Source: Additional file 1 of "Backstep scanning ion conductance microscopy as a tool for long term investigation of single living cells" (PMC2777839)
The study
The authors use scanning ion conductance microscopy (SICM), in which a fluid-filled pipette of about 1 µm inner diameter senses a surface through a 3% rise in electrical resistance, without touching it. They scan living cultured neural cells repeatedly over hours to record their surface shape.

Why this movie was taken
It is the example of a fine cell structure. It shows the terminal part of a process (neurite) of a living, untreated rat hippocampal neuron on a poly-L-lysine-coated plastic dish, with a lamellipodium at its end. There is one panel, a top view, with no fluorescent marker; grey level appears to represent surface height, brighter being higher. Eleven scans were made in 520 min, about 20 min each, with steps of 500 nm laterally and 100 nm vertically. No clock or scale bar is visible in the frames supplied; the field is probably about 30 µm wide (inferred from pixel number and step size). The file has more distinct frames than scans, so some may be blends between scans. The view may be oriented differently from the paper's figure.

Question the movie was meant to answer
Can the same living nerve cell process be imaged repeatedly for hours, and does its shape or position change in that time?

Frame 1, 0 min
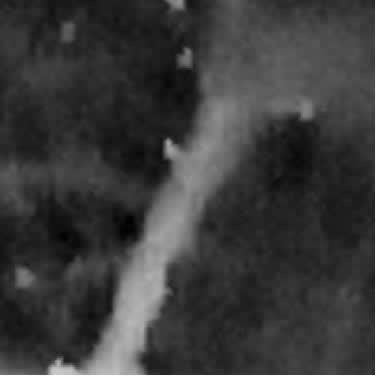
A living rat hippocampal neuron is holding a process out across a poly-L-lysine surface, with its end flattened into a lamellipodium. The neurite shaft stands highest where it enters the field, presumably the cell-body side. It is roughly 3.5 µm wide there by the estimated scale, and it descends before broadening abruptly into a low, wide sheet.

That height profile fits what is known from other neurons. Bundled microtubules and neurofilaments fill the shaft, stiffen it and carry membrane and organelles outward. At the end, a thin branched actin network pushes the membrane forward while myosin and retrograde flow pull it back. Adhesion to the substrate decides whether that balance produces advance, stalling or retraction. None of these molecules is labelled here; the scan reports only surface height.

The shaft is now continuous and smooth, without the beading or breaks expected of a degenerating neurite, so the process looks intact. A small peg on the shaft's flank could be a short filopodium or young side branch, but attached debris would look similar, as would the isolated raised spots nearby. Repeated scans will test whether this process keeps its form or remodels over hours. Each takes about 20 min, so faster ruffling or filopodial movement will be missed.

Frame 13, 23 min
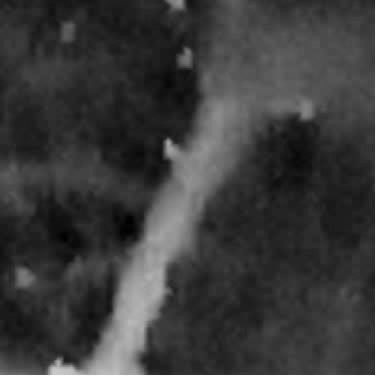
The neurite shows no measurable change: the shaft keeps its course, width and height, the lamellipodium keeps its margin, and the peg on the flank has neither grown nor withdrawn.

This is weak evidence that the neuron is quiet, because even the fine grain of the bare substrate repeats, so the movie is probably still showing the first scan. Eleven scans over 520 min average roughly 50 min apart, so the sampling is coarser than the 20 min per scan suggested in my earlier note.

In other cultured neurons, lamellipodial actin turns over within seconds to minutes, and filopodia extend and retract within minutes. The lamellipodium here could therefore have been ruffling unseen. The peg's persistence likewise cannot yet separate a stable side branch from attached debris. The first real test of stability will be a frame in which the substrate grain also differs.

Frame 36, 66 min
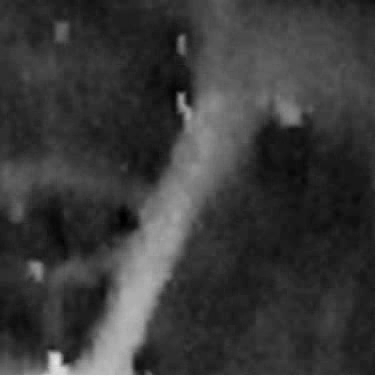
The neurite keeps its overall form while its edges remodel. The substrate grain now differs, so this is a genuinely later scan. The shaft still runs unbroken into the low lamellipodium, but its flanks are straighter and smoother. They have shifted by at most a few 500 nm steps, too little to call thinning or sideways movement.

The flank peg is gone from its old site, and a thinner one stands about 3–4 µm nearer the lamellipodium, which weakens the stable side branch idea. One filopodium may have withdrawn as another formed. Attached material could also have moved, since nearby isolated spots have been displaced too, and one scan cannot trace their identities.

At the lamellipodium's inner corner, a raised patch has enlarged to about 2 µm, perhaps membrane folding upward as a ruffle. In other neurons, actin turnover reshapes such margins within minutes, while microtubules preserve the shaft. That division would fit what persists and what changes here.

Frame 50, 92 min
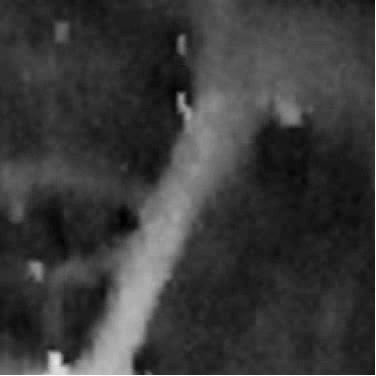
The neurite shows no new remodelling: the shaft, the thin flank peg, the raised patch at the lamellipodium's corner and even the substrate grain all repeat. The movie is therefore almost certainly still showing the scan seen at 66 min, so the repeat cannot tell us that the edges have settled or that the patch is long-lived. In other neurons, a membrane ruffle usually folds and collapses within minutes. If the patch returns in a genuinely new scan, a thicker, more stable swelling or attached material would become likelier than one persisting ruffle.

The held scan also shows two low ridges on the peg side of the shaft. The one nearer the lamellipodium is a broad arch that runs in from beyond the field and falls away close to the shaft. The one nearer the presumed cell body is narrower; it leaves the shaft's flank and bends back toward the cell-body end. Both were already faintly present in the first scan, and together with the shaft they enclose a hollow that reads lower than the open dish. They could be thin collateral branches or another cell's processes on or under this neurite, but uneven substrate coating would also give such faint relief. Growth or withdrawal in later scans would favour a living process.

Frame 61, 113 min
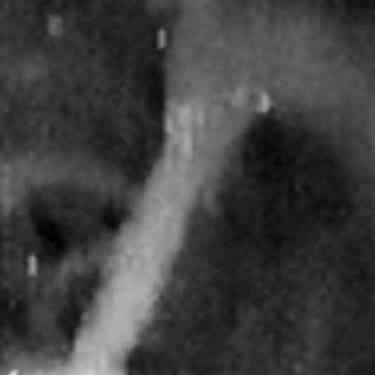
The shaft has broadened while the lamellipodium and the neck behind it remodel. This is a new scan. Toward the presumed cell body the shaft is about 1 µm wider, from roughly 3.7 to 4.8 µm, with its crest no higher. Its peg-side flank moved out while the opposite flank stayed almost in place. The upper shaft on the peg side moved by about 1 µm, as did the neighbouring hollow, so part of the shift is probably registration drift, but uniform drift cannot widen a shaft. Cytoplasm or membrane may have moved in, or the shaft may have spread flatter on its substrate; surface height alone cannot say which.

The lamellipodium's margin on the peg side moved about twice as far as the shaft beside it. That leaves perhaps 1 µm of true outward spreading, only a couple of scan steps.

The thin peg has gone, and the margin now lies where it stood, with small raised bumps on the adjoining neck. A filopodium may have been folded back or absorbed by the advancing sheet; detached debris remains possible. The raised patch at the opposite inner corner has shrunk to about 1 µm, as a collapsing ruffle would, and a small bump has appeared on that flank of the shaft. The two low side ridges remain, without clear growth.

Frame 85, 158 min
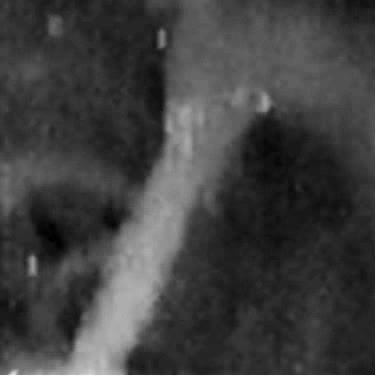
The neurite shows no detectable remodelling: its shaft, neck, lamellipodial margin and small flank bump all repeat, along with the substrate grain. The movie is almost certainly holding the 113 min scan, so the 45 min between frames adds no evidence that the neuron was quiet.

The earlier change can still be judged as a rate. If successive scans are about 50 min apart, roughly 1 µm of outward spreading is a very slow net advance. In other cultured neurons, lamellipodia can protrude by that much within minutes, so this one has probably been nearly balanced, with actin assembly offset by retrograde flow and retraction. A brief advance that then stalled would leave the same record.

The smallest bumps are only a few scan steps across, like the isolated spots on the bare dish, so some may be point measurement errors rather than membrane or debris. Recurrence at the same site in a new scan would favour real structures.

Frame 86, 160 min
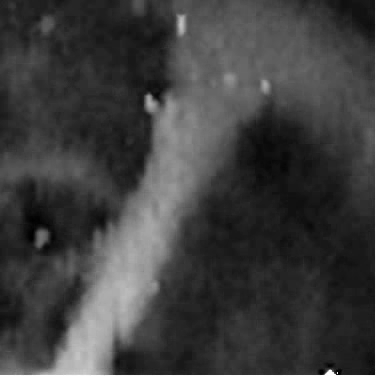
The lamellipodium has drawn back on the peg side while the shaft persists. This is a new scan, so the change belongs to a scan interval of roughly 50 min, not the 2 min between frames. The shaft and neighbouring hollows share a shift of about 1 µm, probably mostly drift, but that margin has moved the opposite way. Relative to the neck it has retracted about 1 µm, roughly cancelling the earlier spreading. The near balance I inferred may therefore be slow alternation: actin assembly gaining for one interval, contraction or weaker adhesion for the next.

A small knob now stands in the vacated corner, perhaps a retraction remnant or debris. The neck bumps and shaft-flank bump have not recurred, whereas the two at the opposite inner corner have, favouring real structures there.

Toward the presumed cell body, the shaft has an abrupt notch. Its straight edge suggests an offset between scan lines, possibly from movement during the scan, rather than a break.

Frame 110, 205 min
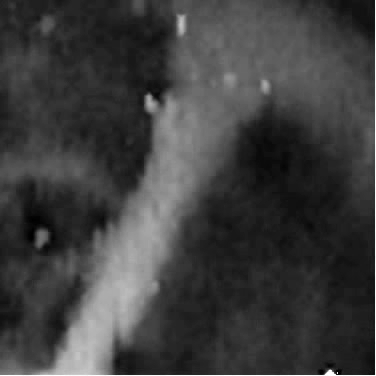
The neurite shows no detectable remodelling: the shaft, retracted lamellipodial margin, corner knob and abrupt shaft notch all repeat together with the substrate grain. The movie is almost certainly holding the scan seen at 160 min, so these 45 min cannot show whether the retraction stopped, continued or reversed.

The held scan does show a small bump on the shaft flank away from the former peg. It stands about 7 µm nearer the presumed cell body than the bump of the previous scan, so it is not that one returning. Fainter points stood at about the same place on this flank in the earlier scans, so a small lasting membrane swelling or attached particle is possible.

On the opposite flank, between the two low side ridges, the edge bears a few short, parallel projections. They might be small filopodia, but their shared direction also fits height errors between neighbouring scan lines. Filopodia should change length or position in a new scan, whereas errors should not recur at the same site on the shaft.

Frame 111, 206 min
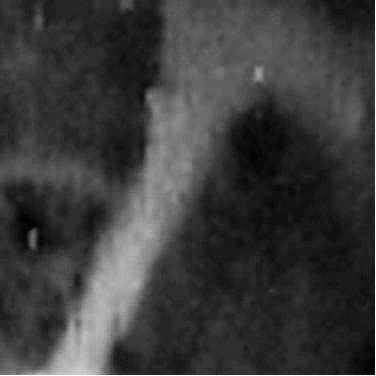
The neuron has slimmed its shaft again and held its lamellipodium near the retracted position. This is a new scan, so the interval is roughly 50 min, not 1 min. The lower shaft is about 0.5–1 µm narrower, because the flank away from the former peg moved in by about 1 µm while the peg-side flank hardly moved. The earlier broadening was therefore probably temporary, as a passing load of cytoplasm or membrane would be, though the change is only one or two scan steps.

The lamellipodial margin on the former peg side and the isolated spots on the dish shifted together by about 0.7–0.8 µm, so most of the margin's movement is probably drift. Retraction seems to have paused, with no clear advance, though a balanced round trip between scans would look the same.

The free-standing knob is gone, and the neck corner now ends in a small attached peak. The knob may have been reabsorbed as a retraction remnant or, if debris, displaced. The short flank projections and the opposite flank bump did not recur, which favours measurement errors, though filopodia could have withdrawn. The shaft notch did recur, weakening my one-off line-offset explanation: it may be a real contour, or an error repeated at a steep edge.

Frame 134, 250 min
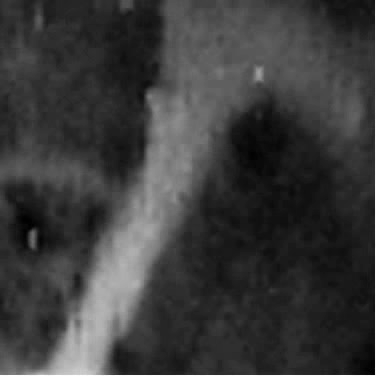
The neurite shows no detectable remodelling: the shaft, the retracted lamellipodial margin, the attached peak at the neck corner and the low side ridge all repeat along with the substrate grain. The movie is almost certainly holding the scan seen at 206 min, so these 44 min cannot show whether the pause in retraction lasted.

The held scan does help with the shaft notch. At about the same level, the opposite flank is also jagged, and the narrow slits on both sides run parallel to one another rather than along the slanting shaft. A pinch from local loss of cytoskeleton or membrane should follow the shaft's own axis, so repeated height errors on its steepest, tallest sides now seem likelier. In either case the shaft stays continuous, with no beading, which argues against degeneration up to this scan.

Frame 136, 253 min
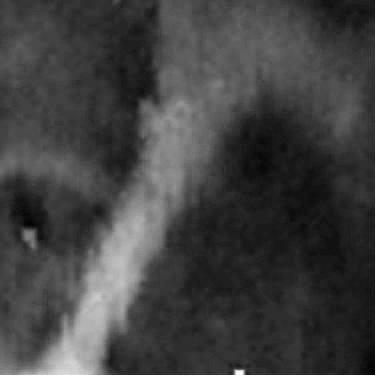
The neuron has drawn its neck corner on the former peg side back toward the cell body, while the rest of its lamellipodium and its shaft stay in place. This is a new scan, so the change belongs to roughly 50 min, not 3 min. The neck corner and a faint inner bump moved back by about 1 µm, but the sheet's inner margin and its far raised patch moved by no more than about 0.3 µm, slightly the other way. A local pull is therefore likelier than shortening of the whole end or uniform drift. Actin and myosin tension, or an adhesion letting go at that corner, could produce it, though the change is only about two scan steps.

The corner peak has broadened into a ragged lobe, perhaps membrane gathering there. The brightest inner-corner bump is gone, so it was probably a ruffle, debris or an error, weakening my case for a lasting structure.

The lower side ridge has lost its separate outline and now merges into a low apron along the shaft. A thin sheet may have filled in there, but this side of the dish also reads higher, so tilt could contribute. The shaft notch recurs, now with parallel teeth along both flanks, further favouring height errors on steep sides over a pinch.

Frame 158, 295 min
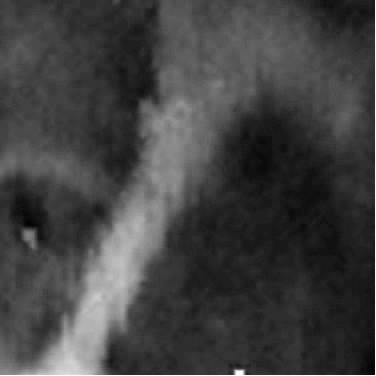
The neurite shows no detectable remodelling: the shaft, ragged corner lobe, far raised patch and side ridge all repeat along with the substrate grain. The movie is almost certainly holding the scan seen at 253 min, so these 42 min cannot show whether the slight pull toward the cell body continued or relaxed.

The held scan does show that the neck's two flanks differ. On the former peg side, the neck and lamellipodium end at an abrupt edge. On the opposite side, the neck tapers into a low fringe that fills the angle beneath the lamellipodium. This could be a thin web of membrane and actin spread between shaft and sheet, with the abrupt side more retracted or under more tension. No actin or adhesion marker tests that, and pipette tilt or scan direction could also blur one flank more than the other. A fringe that advances or withdraws in a new scan would favour living membrane.

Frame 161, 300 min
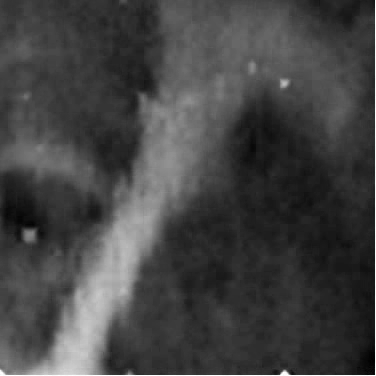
The neuron has kept its shaft and lamellipodium in place while the neck surface was reshaped. This is a new scan, so the change belongs to roughly 50 min, not 5 min. The shaft and the hollow with its spot shifted by less than 0.5 µm, about one scan step, so drift is enough to explain it. The neck corner has returned outward by about 0.5 µm, so the pull toward the cell body has at least partly relaxed.

The ragged corner lobe has narrowed to a thin peak and the neck behind it looks smoother. Gathered membrane may have flattened as actin tension eased, although height noise could roughen one scan more than another. The fringe on the opposite side recurs without clear advance or withdrawal, so its nature stays open.

A small projection now stands on the shaft close to where the arched side ridge meets it. A new filopodium or an edge error would both fit. Two spots near the lamellipodium's inner corner are only one or two scan steps wide, so debris or point errors are likelier than ruffles. The shaft notch is softer, which suits a measurement effect better than a deepening pinch.

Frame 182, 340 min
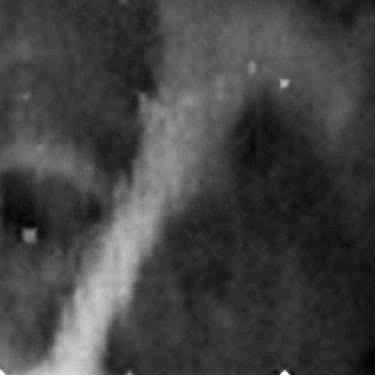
The neurite shows no detectable remodelling: the shaft with its small projection, the thin corner peak, the opposite fringe and the two spots near the lamellipodium all repeat along with the substrate grain. The movie is almost certainly holding the scan seen at 300 min, so these 40 min cannot show whether the neck stays smooth or the projection is a living filopodium.

The held scan does show how the shaft gives way to the lamellipodium. The neck widens by roughly half, counting the fringe, while its height falls gradually, without a swelling or constriction. In other neurons, bundled microtubules splay apart as they enter the growth cone and the membrane flattens over them, which would probably give this profile. A blockage of transported organelles would more likely raise a local bulge, and none is visible, although height alone cannot report on transport.

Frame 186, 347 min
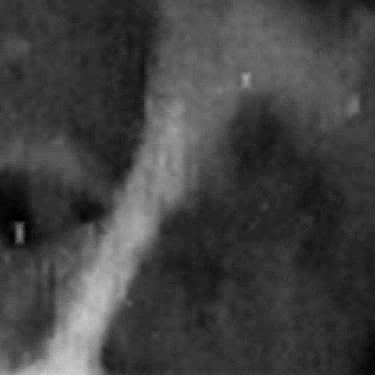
The neuron has smoothed the junction between its neck and lamellipodium on the former peg side while the shaft stays continuous. This is a new scan, so the change belongs to roughly 50 min, not 7 min. The thin corner peak has merged into a straighter margin, and the indentation beside it has filled by up to about 1 µm. Nearby hollows and an isolated spot shifted about 0.5–0.8 µm the same way, so drift explains much of the movement but not the changed outline. A slight re-spreading of the sheet, with actin assembly regaining ground after the earlier retraction, is probable but near the scan's limit.

The shaft projection has not recurred, and the long-lived notch is gone, leaving a smooth flank. That further favours height errors over a pinch. The fringe on the opposite side persists, as a lasting membrane web would, though tilt remains possible. Parallel slits now cross the low relief beside the shaft, more like scan-line errors than filopodia.

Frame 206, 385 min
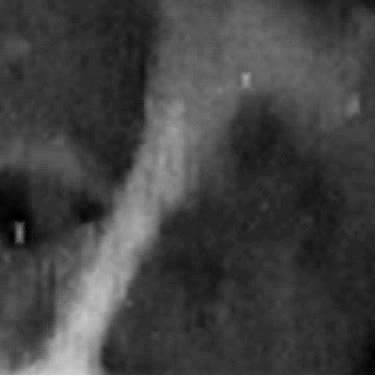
The neurite shows no detectable remodelling: the shaft, the smoothed neck margin, the opposite fringe and the isolated spots all repeat along with the substrate grain. The movie is almost certainly holding the scan seen at 347 min, so these 38 min cannot show whether the slight re-spreading of the lamellipodium continued.

The held scan does show the fringe joining neck to lamellipodium along a smooth concave arc and sloping gradually down to the dish. In other cells, membrane and cortical actin under tension often curve inward like this between adhesion sites, so a thin web held between shaft and sheet is plausible. Without an adhesion marker, and with possible tilt, that stays a guess.

The two brightest spots, one on the lamellipodium and one in a hollow off the neurite, are alike in being elongated along the slits beside the shaft. Their shape is therefore probably set by the scan lines. The hollow's spot, however, has been present in every new scan since 160 min and has moved only with that hollow, so a fixed particle or raised point is likelier than a random error. The spot on the sheet has a less certain history.

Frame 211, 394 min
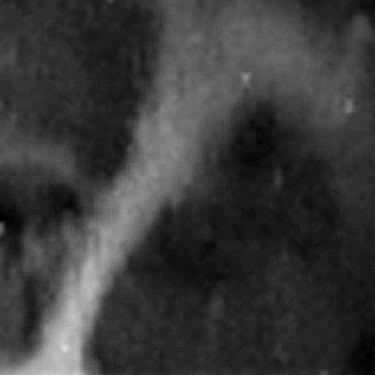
The neuron's neck and shaft have swung toward the former peg side while its lamellipodium stayed where it was. This is a new scan, so the change belongs to roughly 50 min, not 9 min. The sheet's margin on that side, its inner margin and its spot each moved by no more than about 0.3 µm, so the slight re-spreading has neither clearly grown nor reversed. The corner has smoothed into a slope because the neck below it moved outward by up to 1 µm, which straightened the outline from sheet to shaft.

The middle shaft moved furthest, by about 1.5 µm, but the neighbouring hollow and its spot moved with it. Drift building up across the scan is therefore at least as likely as bending under tension. The shaft is unbroken. Its lower part is also about 0.5–1 µm narrower and stands a little higher, as if it had slimmed and rounded up; its lengthwise streaks could be cytoskeletal bundles or line errors.

The spot on the sheet recurs in place and the hollow's spot now lies at the edge of the field, so an attached particle or membrane bump is likelier than a point error for either. The opposite fringe persists.

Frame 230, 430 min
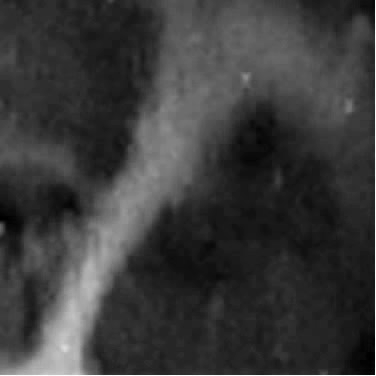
The neurite shows no detectable remodelling: the shaft, the smoothed corner, the opposite fringe and both bright spots all repeat along with the substrate grain. The movie is almost certainly still holding the scan seen at 394 min, so these 36 min cannot show whether the sideways swing of the neck and shaft continued or relaxed.

The held scan does show the shaft broadening at its tallest end into a high foot that spreads toward the former peg side. This could be a branch point, or the taper where the neurite joins thicker parts of the cell; in other neurons, cytoskeletal bundles and membrane converge at both. The soma itself is not in view, so its identity stays a guess, and drift may simply have brought more of it into the field. The small bright point just above the foot could be a membrane bump, attached particle or height error.

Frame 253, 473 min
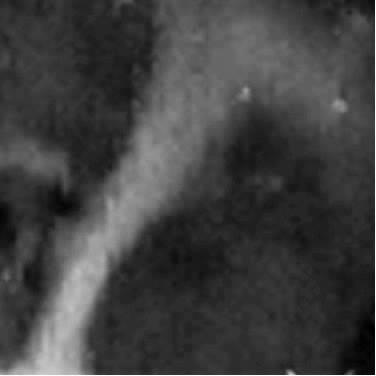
The neuron has kept its shaft and lamellipodium intact while the sheet's inner margin crept slightly toward the cell body. This is a new scan, in view by 445 min and then held, so it covers roughly 50 min of biology. That margin and its bright spot moved about 1 µm, while the hollow beside them moved only about half as far. Slow re-spreading, or a surface carried along by retrograde flow, is possible, but the excess is about one scan step.

The sheet's margin on the former peg side barely moved, by about 0.2 µm on average, so there was no renewed protrusion there. The sheet's outer spot shifted by nearly 1 µm toward that side, so it did not move with the margin; drift along the scan or sliding of a particle would both fit. The foot has mostly left the field, also consistent with drift, and the bright point above it has gone. The two sheet spots recur with altered shapes, favouring attached particles or membrane bumps over random errors.

The jagged shaft step has returned with parallel slits, as steep-edge height errors would. The arched side ridge ends more sharply, but no clear withdrawal shows.

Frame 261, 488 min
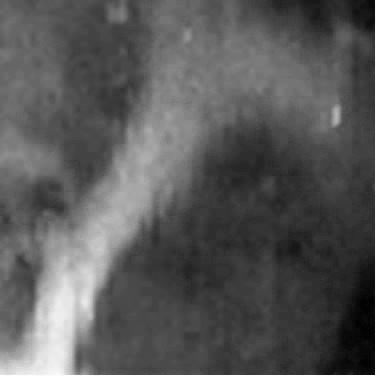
The neuron keeps its neurite continuous while the end nearest the presumed cell body broadens and looks more complex. This is a new scan, so the change covers roughly 50 min. The lower shaft is up to 1–1.5 µm wider, mainly because its former-peg-side flank has moved out. The high foot is back in view, the shoulder on that flank stands higher, and a narrow slit now divides the shaft lengthwise. Incoming cytoplasm or a second neurite lying alongside could do this. The shaft also reads much taller, but the nearby dish rises too and the far corner falls. Once the neighbouring dish is allowed for, most of the apparent rise disappears, so tilt or rescaled heights probably account for much of it, and the slit's direction fits line errors.

The lamellipodium's inner margin moved about 1 µm toward the foot, while the hollows near the foot moved about as far sideways. That makes drift within the scan likelier than neurite shortening. The opposite fringe has narrowed by perhaps 1 µm beyond drift, the first hint of withdrawal, though its edge is toothed.

The sheet's inner spot has gone, weakening my case for it as a lasting particle or bump; the outer one recurs, elongated.

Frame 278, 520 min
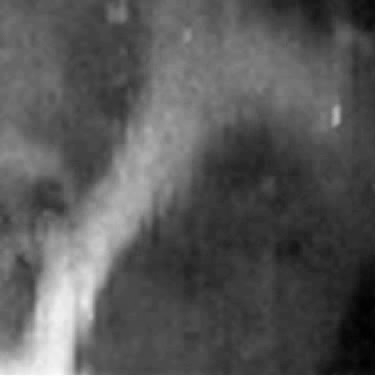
The neurite shows no detectable remodelling: the shaft with its lengthwise slit, the high foot, the narrowed fringe and the substrate grain all repeat. The movie is almost certainly holding its last scan, the eleventh distinct one I have counted, so whether the fringe was truly withdrawing or the shaft thickening stays untested.

Over the whole recording, the neuron kept one continuous process without beading or breakage. Its lamellipodium's former peg side moved out and back by about 1 µm with no sustained advance, while its shaft broadened, slimmed to near its starting width and broadened again. This fits a microtubule-braced shaft ending in an actin-rich edge whose protrusion and retraction nearly balance, although neither cytoskeleton was labelled and drift was often as large as the movement. In dorsal root ganglion growth cones, lamellipodia protrude and retract about every 90 s, reaching about 1.5 µm (PMC4713067). One scan per 50 min could therefore catch such a cycle at different phases, so "stable" here describes the net shape, not inactivity. The survival of this fine process also suggests that repeated scanning did it no gross harm, although there is no unscanned neurite for comparison.

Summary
A hippocampal neuron holds out a tall neurite shaft that flattens through a neck into a low lamellipodium. In other neurons, bundled microtubules brace such shafts, while actin assembly, retrograde flow and adhesion set the edge. Here only surface height is recorded.

I count eleven distinct scans, about 47 min apart; the other frames repeat them. The shaft stays continuous from 0 to 520 min, but its width varies. The lower shaft broadens from about 3.7 to 4.8 µm between 66 and 113 min, slims by 206 min and again at 394 min to near its starting width, and is broad once more by 488 min.

By 66 min the flank peg has changed. By 113 min the lamellipodium on that side has spread by about 1 µm, and by 160 min it has withdrawn about as far. The neck corner is pulled back by about 1 µm at 253 min and partly returns at 300 min. It fills at 347 min and straightens into a slope at 394 min, when the neck and shaft shift outward but the sheet does not.

Slow, nearly balanced protrusion and retraction is possible on this flank, but faster cycles could look the same. In dorsal root ganglion growth cones, lamellipodia cycle about every 90 s over about 1.5 µm (PMC4713067). Much of the outer margin lay outside the early view, so overall advance cannot be judged.

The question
Partly answered. The same process can clearly be imaged for hours: one unbroken neurite, without beading, is recognisable at 0, 158, 253, 385 and 520 min. No gross harm is visible, though there is no unscanned control.

Its shape does change: the neck corner goes from abrupt (0 min) to ragged (253 min), straight (385 min) and sloping (520 min), and the shaft widens and narrows by about 1 µm. Whether the whole process moved is unclear. It ends several µm from its starting place, but the neighbouring hollows shifted similarly, so drift explains most of this. Local movements of about 1 µm are only two scan steps, and anything faster than the scan interval is missed.

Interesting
1. Between 385 and 520 min the middle shaft shifted sideways by about 2–2.5 µm and its neighbouring hollow by about 3 µm, while the lamellipodium moved by only 1–1.5 µm. The neuron may be bending its neurite under tension, perhaps from the side ridges if they are collaterals. Confidence is low, because drift within scans fits too. Fixed surface beads, reversed scan order and optical imaging between scans would test it.

2. The shaft broadens at 113 min with no gain in height, and one flank moves while the other stays. Uniform drift cannot do that. Cytoplasm or organelles may be passing, or the shaft may flatten and round up again. Confidence is moderate for the change and low for its cause. At 488–520 min tilt or rescaling adds to the apparent height. Plane-corrected heights with a cytosolic volume label would test it.

3. The neck ends abruptly on the former peg side, until 394 min, but slopes through a lasting fringe on the other. This could be an actin-supported membrane web with asymmetric adhesion. Confidence is low to moderate. Live actin and paxillin labels, plus scans with the dish rotated, would separate biology from tilt.

